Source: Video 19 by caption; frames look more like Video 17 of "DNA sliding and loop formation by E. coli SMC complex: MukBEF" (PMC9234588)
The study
The author uses TIRF microscopy of purified proteins and DNA to ask how MukB, with or without its partners MukE and MukF and ATP, interacts with DNA. Either the DNA or MukB is fixed to a PEG-coated glass surface.

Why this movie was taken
It belongs to the assay with His-tagged MukB held on the surface by a biotinylated anti-His antibody. No cells are present. DNA, probably 48.5 kb lambda DNA, is stained with Sytox orange and shown in grey; MukB itself is not seen. Red dots appear to mark tether points, where DNA is held on the surface. Laser light can break the stained DNA. If this is Video 19, MukE, MukF, ATP and calcium in 150 mM NaCl were also flowed in; if Video 17, they were not. Single panel; clock in seconds, starting at 0.00 s; scale bar 2 µm.

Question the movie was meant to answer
How does DNA held by surface-bound MukB behave over time, including if it breaks?

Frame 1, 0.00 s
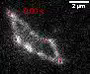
MukB is the SMC subunit of MukBEF, the complex that organises the E. coli chromosome: a dimer with long coiled-coil arms, a hinge that dimerises, and ATPase heads that clamp DNA together with MukF and MukE in the complex's structure (PMC8669397). In other work MukB alone also holds DNA, without needing ATP (PMC4937444). Here His-tagged MukB, itself unseen, is held on the glass by antibody, so any DNA it grips becomes pinned there. Sytox orange shows only the DNA. The experiment asks whether those grips hold, slide or let go as the DNA fluctuates, and what happens to the tension and the free ends if laser-excited dye cuts it.

At the start the DNA is held as an elongated loop, its two arms running between marked tethers about 7 µm apart, with a third marked tether partway along one arm. The two arms total at least 14 µm, which fits one lambda molecule (about 16 µm, longer with dye bound) doubled back between its attachments. The arms bow apart and look broad and diffuse, so the DNA between tethers is probably slack and moving thermally. Brighter patches on the arm without the middle tether suggest locally coiled DNA or segments nearer the glass. No break is evident, and one frame cannot show whether MukB forms every tether or whether the loop is truly closed.

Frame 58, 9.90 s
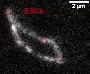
The DNA stays anchored through these ten seconds while the slack between its anchors keeps fluctuating, so the surface grips are outlasting the thermal pulling of the chain. All three clearly marked tethers keep their places and both arms remain traceable, with no recoiling end that would signal a cut. The arm without the middle tether also bends at one fixed spot, nearly 3 µm from the far tether (the end tether farther from the middle one). There its sideways motion is only about 0.05 µm, as small as at the middle tether and two to four times less than elsewhere on the arm. A faint mark lies at this bend, so it is very probably a fourth tether, perhaps another MukB. DNA could still slip through a fixed grip unseen, but neither arm steadily shortens.

Beside the bend, toward the other end tether, DNA repeatedly gathers into a bright cluster, most compactly at about 1.2, 3.2 and 6.5 s, then loosens. The return to one stretch suggests that the neighbouring grip keeps slack near the glass, where TIRF excitation is strongest. This needs no active compaction. By 9.9 s the arms run close together near the far tether, probably another fluctuation rather than bridging.

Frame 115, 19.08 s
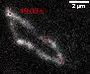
The surface grips still hold, and the DNA between them keeps exchanging slack without net shortening. All three clearly marked anchors stay in place, and the bend on the arm without the middle tether stays just as fixed while the strand toward the far tether sways, which supports a fourth grip there. The arms, close beside the far tether at 9.9 s, part and draw together several times before lying open almost to the anchor by 19 s. Those reversals argue against a stable MukB bridge zipping the arms together and support the thermal reading.

Beside the bend, DNA gathers again into a bright cluster, strongly at about 13-14 and 17.5 s, then spreads by 19 s. At about 12-13 s a dim gap interrupts this arm, but its sides do not recoil and the strand is traceable again within a second, so it was probably thinly stretched DNA or a segment lifted out of the evanescent field, not a cut. A compact bright body, probably a loose DNA coil, drifts in about 3 µm from the bend at about 11.7-12 s and leaves again, without joining the loop or staying on the surface.

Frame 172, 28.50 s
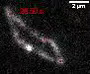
The DNA remains held at its three clearly marked anchors and at the bend on the arm without the middle tether, nearly 3 µm from the far tether. The bend softens briefly around 27 s, when the strand beside it bows into a smoother curve, but the DNA never leaves the spot: its sideways motion there stays near 0.05 µm, against about 0.1-0.2 µm elsewhere on the arm. That favours a lasting fourth grip, possibly MukB, over DNA merely lingering near the glass.

On the same arm DNA gathers at two places about 1 µm apart, merging by about 24 s, separating by 25 s, and ending as one compact cluster at the site farther along from the bend. This back-and-forth fits slack shifting thermally along the chain, with height changes in the TIRF field adding flicker; neither arm shortens progressively, so nothing indicates active reeling. The DNA beside the cluster is dim at the end, but the strand beyond it has not recoiled, so no cut is evident.

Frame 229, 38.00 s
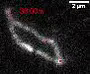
The DNA stays intact on its three clearly marked anchors and at the fixed bend on the arm without the middle tether, while its slack spreads within the stretch next to that bend. The compact cluster loosens by about 30 s and from about 32 s becomes a bright segment 1-1.5 µm long. The segment dims and brightens but stays between the bend and a recurring dim gap. The bend sharpens and softens as the strands beside it sway, yet it stays at one site to within about 0.05 µm, so a single lasting grip, possibly MukB, explains it better than repeated transient contacts. Such a grip could hold the adjoining slack near the glass, and the dim gap may be where the slack arches away from it. A faint strand crosses the gap at about 32 s and its sides never recoil, which argues against a cut.

Beside the far tether the arms draw together again over roughly 1 µm from about 35 s. Since earlier pairings reversed, this is probably thermal too. At the end, DNA just beyond the middle tether forms a sharper corner, perhaps another brief contact.

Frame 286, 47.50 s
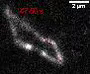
The anchors still hold the DNA, and its slack keeps redistributing without a cut. On the arm without the middle tether, the long bright segment thins out at about 41.2 s and is back as a compact cluster within about half a second. It loosens and tightens again, most strongly at about 44 and 46 s. Loss and recovery so fast argue against a stably condensed, protein-locked structure. The bend beside it stays fixed, so the preferred place of the cluster is best explained by slack lying next to a surface grip, perhaps MukB, with TIRF's height-dependent excitation adding to the contrast.

By 47.5 s a second patch appears about 1.6 µm away across the recurring gap, as at earlier times, so the grip is not holding all the bright DNA in one stretch. The middle-tether arm also fades beside its anchor toward the far tether at about 46.7 s, but is traceable again at 47.5 s without recoil, so it did not break. The corner beyond the middle tether rounds off and varies, weakening the case for a contact there.

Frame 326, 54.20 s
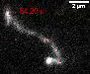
The DNA breaks on the arm without the middle tether between about 53.9 s, when that arm is still continuous, and 54.05 s, when a wide gap has opened in it. Laser-excited Sytox orange is the likely cause, since under continuous laser light such intercalating dyes form radicals that can cut both strands (PMC6868158). The cut lies on the end-tether side of the fixed bend: at 54.05 s the half coming from the far tether still reaches the bend, while the other half has already drawn in to within about 2 µm of the other end tether. By 54.2 s the first half has left the bend too and hangs as a tail of about 1 µm from the far tether, and the second is a compact coil about 1.1 µm from its tether on a thin strand. This is entropic recoil. The coil's brightness suggests it carries more of the cut DNA. Its offset may mean unfinished relaxation or a new surface contact.

The middle-tether arm still spans all three anchors, so the end grips resist slippage for now even with one side free. A faint mark is now bare at the bend. The fourth grip therefore held its DNA for some 54 s, yet lost it within about a third of a second of the cut. The free end, which must have been short there, probably slid out of it, although unbinding under the recoil is possible.

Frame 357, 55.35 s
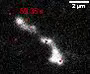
The DNA lets go of its far anchor at the end of this interval, between about 59.05 s and the current frame, whose clock reads 59.35 s. The marked site is left without appreciable DNA, and the strand's bright end lies roughly 1.2 µm closer to the middle tether. With tension released, the chain is recoiling entropically. Before release, the cut tail at this anchor first gathers into a bright ball by about 54.4 s. From about 56 to 58 s the ball loses roughly a third of its signal while the strand between the far and middle tethers gains more than that. The tail's DNA was therefore probably drawn through the far grip until its end slipped out, although height changes in the TIRF field could mimic part of this. Unbinding or another cut right beside the anchor remain possible. The far grip outlasted the first break by only about 5 s.

Meanwhile, the freed DNA at the other end tether swung close in, stretched into a tail about 1.7 µm long at about 58.5 s, then collapsed against the neighbouring strand. This free motion argues against the new surface contact I suggested. The middle and end tethers still hold. DNA brightens around and between them, so slack may be passing the middle grip, but overlap with the collapsed tail also fits. A dim stretch beyond the middle tether could be thin DNA or another cut.

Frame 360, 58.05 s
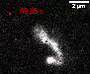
The freed DNA is now recoiling from its lost far anchor toward the middle tether. On the frame's own clock (apparently 59.35 to about 59.85 s), its loose end goes from roughly 3.7 to 2 µm from that tether in half a second. With no tension left, entropy draws the chain in against water drag, and its end spreads into a broad, diffuse mass as it relaxes.

The dim stretch beyond the middle tether fills in early, leaving one continuous strand, so it was thin or out-of-focus DNA, not the second cut I raised.

The cut tail at the end tether swings away from its neighbour, falls back and parts again, ending as a compact coil about 1 µm out on a thin link, so its collapse was only transient. DNA between the middle and end tethers still looks brighter with the tail apart, which favours slack passing the middle contact over mere overlap. That contact may therefore be loose or slipping; the end grip clearly holds.

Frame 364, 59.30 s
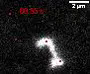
The middle contact now acts as a pivot for the freed DNA, which keeps relaxing around it. The loose end shortens from about 2 to 1.1 µm from that tether, its diffuse mass condenses, and it swings away from the lost far anchor until the strand bends sharply at the mark. Entropic recoil plus thermal motion explains this without active compaction. A strand narrowing and turning at this point supports a real grip, probably MukB. That tempers my suggestion of a loose contact, although a fixed grip could still let DNA slide.

Between the middle and end tethers, the strand first bows outward, then draws nearly straight and bright, so any extra slack there has probably redistributed or coiled beside the tethers. The cut tail's coil stays about 1 µm out, then falls back beside the end tether, where it now forms a broad mass. An earlier collapse reversed, so this one may too. Neither remaining tether releases over these 0.7 s, which end at about 60.55 s. The loose end's retraction is much slower than in the half second after release, as expected once most of the tension is gone.

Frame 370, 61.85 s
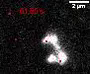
The middle contact still tethers the DNA, but the loose tail beyond it almost disappears, consistent with DNA slipping through the grip or folding back over it. The tail first swings around the mark at about 1 µm long, then shortens over roughly half a second. By 61.55 s less than about 0.5 µm remains beyond the mark toward the lost far anchor, and the bulk lies toward the end tether. The share of the DNA signal beyond the mark falls from about a quarter to under a fifth, after about a third just before this interval began to unfold at 59-60 s, while signal rises near the end tether. A shift reaching that far along favours passage of some DNA through a fixed but loose contact. Entropy could drive this without ATP, though overlap and height changes are not excluded.

Between the tethers, DNA gathers beside the middle mark at about 61.2 s, leaving a dim gap, then forms one thick, continuous strand in the next frame, so it was not cut.

The cut tail at the end tether repeatedly extends and collapses, ending as a coil about 0.9 µm out on a faint link. Its latest collapse was therefore also transient, and the end grip still holds.

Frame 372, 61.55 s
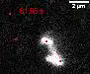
The freed DNA is coiling loosely around the middle contact, and less of it has passed through that grip than the vanishing tail suggested. The loose end first re-emerges, reaching about 0.8-1 µm beyond the mark on the side away from the end tether, then draws back into a compact mass about 1.2 µm long that straddles the mark. This quick return suggests part of the tail had only folded back over its anchor. The signal beyond the mark recovers only partly, to about a fifth to a quarter of the DNA, so some net slippage before this remains likely. Thermal motion of a nearly tensionless chain explains both moves without active compaction.

Between the tethers, DNA that had bunched beside the middle mark disperses, leaving a faint, broad but continuous strand. The slack is probably coiled at both ends or partly out of the evanescent field.

The cut tail's coil merges with DNA beside the end tether, though earlier collapses reversed. Both grips hold, and all this takes only about 0.3 s.

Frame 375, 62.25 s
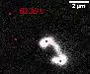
The freed DNA keeps fluctuating around two grips that still hold, with no net loss of its loose end through the middle contact. DNA clumped at that mark first spreads toward the end tether, then the loose end pushes about 0.7 µm out beyond the mark, and finally it swings round to the side facing the cut tail, forming a hook. The tail's re-emergence further weakens the case for steady slippage, although small back-and-forth sliding through the grip could be hidden in the coil.

Between the tethers, the faint strand fills in and bows outward as a continuous arc, so the earlier dimness was slack stored elsewhere or out of the evanescent field. The cut tail stays merged with DNA at the end tether and its reach shrinks from roughly 1.4 to 0.9 µm, while DNA shifts to the anchor's other side. Thermal rearrangement of slack coils explains this without active compaction. The blurred clock suggests all this took about half a second.

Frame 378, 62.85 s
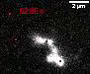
The two surface grips still hold, and the freed end beyond the middle contact now stretches out to its longest reach since the tail shrank there. It first hooks about 1.1 µm toward the cut tail, draws back into a compact mass, then swings round toward the lost far anchor and reaches about 1.5 µm. This strengthens the case that folding hid much of the tail at 61.55 s, though DNA sliding back out through a loose grip would look similar.

The cut tail reaches about 1.7 µm from the end tether, bends, then contracts into a broad mass beside it. The two loose ends come within roughly half a micrometre of each other and part again, so no lasting bridge forms between them.

Between the tethers, the strand dims and blurs, then brightens into a continuous line bowed toward the cut tail. It was therefore not cut: slack probably shifted into the coils or out of the evanescent field. Thermal motion explains all of this without active compaction.

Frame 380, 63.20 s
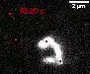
The freed DNA keeps shifting slack around its two remaining grips, moving much of it from the end-tether coil into the stretch between the tethers within about a third of a second. The coil first swells to nearly 2 µm across, leaving only a faint link toward the middle contact. It then shrinks as that link becomes a thick, continuous arc bowed away from the cut tail, opposite to its earlier bow. This supports slack from between the tethers having been stored in the coil, although sliding through the end grip or DNA settling closer to the glass could contribute.

Beyond the middle contact, the loose end folds toward the cut tail and its reach falls from about 1.5 to 0.9 µm, another reversible-looking retraction. The cut tail separates from the coil and extends about 1.7 µm again, so its merging was transient. A small dark spot beside it resembles a tether mark, but one frame cannot establish a new contact. Thermal motion suffices throughout.

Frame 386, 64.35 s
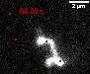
The freed DNA keeps trading slack around its middle and end grips, both of which hold through this further second of free motion. Beyond the middle contact, the loose end folds back over its anchor, then swings out again toward the lost far anchor. By the current frame its coil lies about 0.9 µm out, with a faint wisp reaching roughly 1.3 µm, probably a thin or fast-moving end. This quick reversal again favours folding over net slippage.

The cut tail swings against the strand between the tethers, overlaps it for about two frames, then separates, so no lasting bridge forms. It no longer shows the small dark spot beside it, which therefore gives no support for a new contact.

Between the tethers, the strand thins and nearly disappears as the end-tether coil broadens to about 2 µm, then returns as a continuous line. Slack probably entered that coil again, though movement out of the evanescent field could contribute. Thermal motion suffices, without active compaction.

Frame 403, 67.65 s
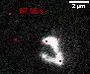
Both remaining grips hold for another 2.8 s, to about 67.05 s on the movie's clock, while the slack DNA around them repeatedly folds, collapses and stretches. Beyond the middle contact, a faint blob appears about 1.6-1.9 µm out at about 64.4-64.75 s, at first across a dim gap and then on a visible link. After a haze farther out at about 65.05 s, a connected tail of similar reach returns at about 65.55 s. The blob was therefore probably the tail's coiled end on a thin link, not a cut fragment. The tail then swings from side to side at about 1 µm until near 66.7 s. By the end less than 0.5 µm remains beyond the mark toward the lost far anchor, and DNA masses on the end-tether side. Earlier disappearances like this reversed, so folding back seems likelier than further net slippage.

The cut tail collapses into the end-tether coil from about 65.7 to 66.55 s, while the strand between the tethers thins. It then extends again to about 2 µm, and that strand thickens. Slack and overlapping tails both contribute to the coil's brightness, and nothing here requires active compaction.

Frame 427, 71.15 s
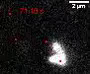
The DNA comes off the middle grip, leaving the end tether as its only firm anchor. The loose tail beyond the middle mark shrinks for good: its share of the DNA signal falls from about a fifth at 67-68 s to under a tenth by about 69.3 s, apart from a brief stretch at about 68.9 s. At about 69.7 s the strand lies just beside the mark. DNA touches the mark again near 70.2-70.4 s and still lies within about 0.3 µm of it at 70.9 s. In the next frame, at about 71.1 s, it has recoiled roughly 0.8 µm toward the end tether. The final release falls between 69.7 and 71.1 s, probably near the end of that span. No DNA stays at the mark, which argues against a simple photocut. The steady loss of the tail before release favours the end sliding out through the MukB grip, although MukB unbinding would look similar, so my preference for folding over net slippage no longer holds for this final retraction.

The cut tail briefly meets the neighbouring strand in a ring about 1 µm across at about 69.1 s, then parts again, so no lasting bridge forms. Now nearly tensionless, the DNA masses at the end tether, as entropic recoil predicts without active compaction.

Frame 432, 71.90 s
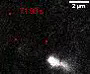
The DNA, now free of the middle grip, collapses onto its last anchor, and then much of its signal at that anchor suddenly drops. The released strand reaches just over 2 µm from the end tether at first and about 1.1 µm some 0.6 s later, with no DNA returning to the middle mark. This supports full release there and fits entropic recoil. The cut tail briefly closes a ring with this strand, parts, extends about 1.7 µm and contracts to a lobe beside the anchor, so again no lasting bridge forms.

Between the last two frames the bright coil over the end tether disappears. A compact mass remains on the cut-tail side, joined by a narrow waist near the mark to a dim streak over 1 µm long on the opposite side. The released strand has probably swung across the anchor, moving fast or partly out of the evanescent field. A new photocut or loosening of this grip would look similar. DNA still passes close to the mark, so final detachment is not established.

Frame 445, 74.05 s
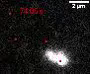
The end grip still holds the DNA, which now folds and stretches around this one anchor as two loose arms. DNA covers the mark again by about 72.05 s, thins there once more at about 72.4 s, and then stays centred on it to 74.05 s. The DNA's total signal dips by about a quarter during these lapses and recovers. That makes the release or loosening I raised unlikely, and fits DNA swinging across the anchor or briefly leaving the evanescent field.

At about 72.3 s a faint blob lies some 1.7 µm out on the side where the streak pointed, across a dim gap, and then disappears. At about 72.9 s a similar bead stands nearly 1.9 µm out on the same side, now on a visible strand, while the other arm reaches about as far on the opposite side. The earlier blob was therefore probably this strand's coiled end on a thin link, not a cut fragment.

Both arms then contract into lobes that pivot, part and partly merge. Two arms leaving one point in opposite directions show that the grip holds internal DNA, probably by MukB. Neither arm reattaches at the empty marks, and the reversible coiling needs no active compaction.

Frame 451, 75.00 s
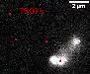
The end grip holds for another second while one of the DNA's two loose arms uncoils from the mass around it and reaches farther than any loose arm has from this anchor. The two lobes first merge over the mark by about 74.2 s and then reopen. A dim, diffuse arm appears some 2 µm out near 74.55 s and is only a haze beside the mass one frame later. By 75.00 s it ends in a compact bead about 2.6 µm away, on a faint but traceable link.

The bead is probably the coiled free end, and the blurred link is probably thin, fast-moving DNA partly out of the evanescent field. This supports my reading of the earlier isolated blobs as ends on links too faint to see. Thermal motion could produce such a reach, but it is long for a slack chain, so weak residual flow or a brief contact at the bead is possible. A photocut fragment starting to leave is not excluded. The other arm remains coiled within about 1 µm of the anchor.

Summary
MukB fixed to the glass pins Sytox-stained DNA at points, while the DNA between them moves thermally. From 0 to 53.9 s the DNA stayed an elongated loop held at four places: three clear marks and a fainter one at a fixed bend, where the arm's sideways motion stayed near 0.05 µm, as at the middle tether. Its bright clusters gathered and dispersed, and neither arm progressively shortened. The DNA broke between about 53.9 and 54.05 s, probably by laser photodamage, and the freed halves recoiled. The fourth grip lost its DNA by 54.2 s, the far anchor between about 59.05 and 59.35 s, and the middle anchor between about 69.7 and 71.1 s. The end anchor still held at 75.00 s, with one loose arm stretched about 2.6 µm away. Entropic recoil and thermal motion explain these movements without active compaction.

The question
Partly answered. DNA held by surface-bound MukB remains tethered while fluctuating for nearly 54 s. After the break it recoils, pivots around the remaining contacts (61.55 and 64.25 s) and leaves three of the four one after another, ending on one anchor (75.00 s). The grips are thus lasting but reversible, and nothing shows DNA being reeled in or stably condensed. Another movie of the paper, with a straight DNA between two points, runs a similar course: continuous for over 20 s, then rearranged, held at one end by about 37 s and adrift by about 50 s.

The movie does not prove whether grips slide or unbind, since MukB is invisible and coils hide the ends. It cannot prove that MukB forms each tether, or test MukE, MukF or ATP, because the video's identity is uncertain and no matched control is known.

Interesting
1. After the cut, anchors lost DNA in order from one free end: fourth, far, then middle. Before the far grip let go, its tail dimmed while the strand on the other side brightened; the share of signal beyond the middle mark fell from about a third to a fifth, then under a tenth, before release. DNA ends may therefore slip out through loose or encircling grips. In other work MukB retained circular but not linear DNA after a high-salt wash, and cutting circular single-stranded DNA released much of it (PMC4937444). Confidence is moderate; unbinding and height changes in TIRF could look similar. Test with end-blocked versus free-ended DNA and labelled MukB.

2. The loose arms touched, even closing rings at about 69.1 and 71.2 s, yet parted within a second or so, and no emptied mark visibly recaptured DNA. Surface MukB may rarely bridge or rebind slack DNA here, or its sites may be inactive or sparse. Confidence in the lack of lasting bridges is moderate; the cause is a guess. Test by varying MukB density, salt and MukEF/ATP.

3. The fourth grip held as firmly as the middle one until the cut, then lost its DNA within about a third of a second, while the far and middle grips lasted about 5 and 16-17 s longer. The length of DNA left between grip and free end may matter more than grip strength. Confidence is low to moderate, from one molecule. Test by cutting at known distances from single, counted MukB tethers.

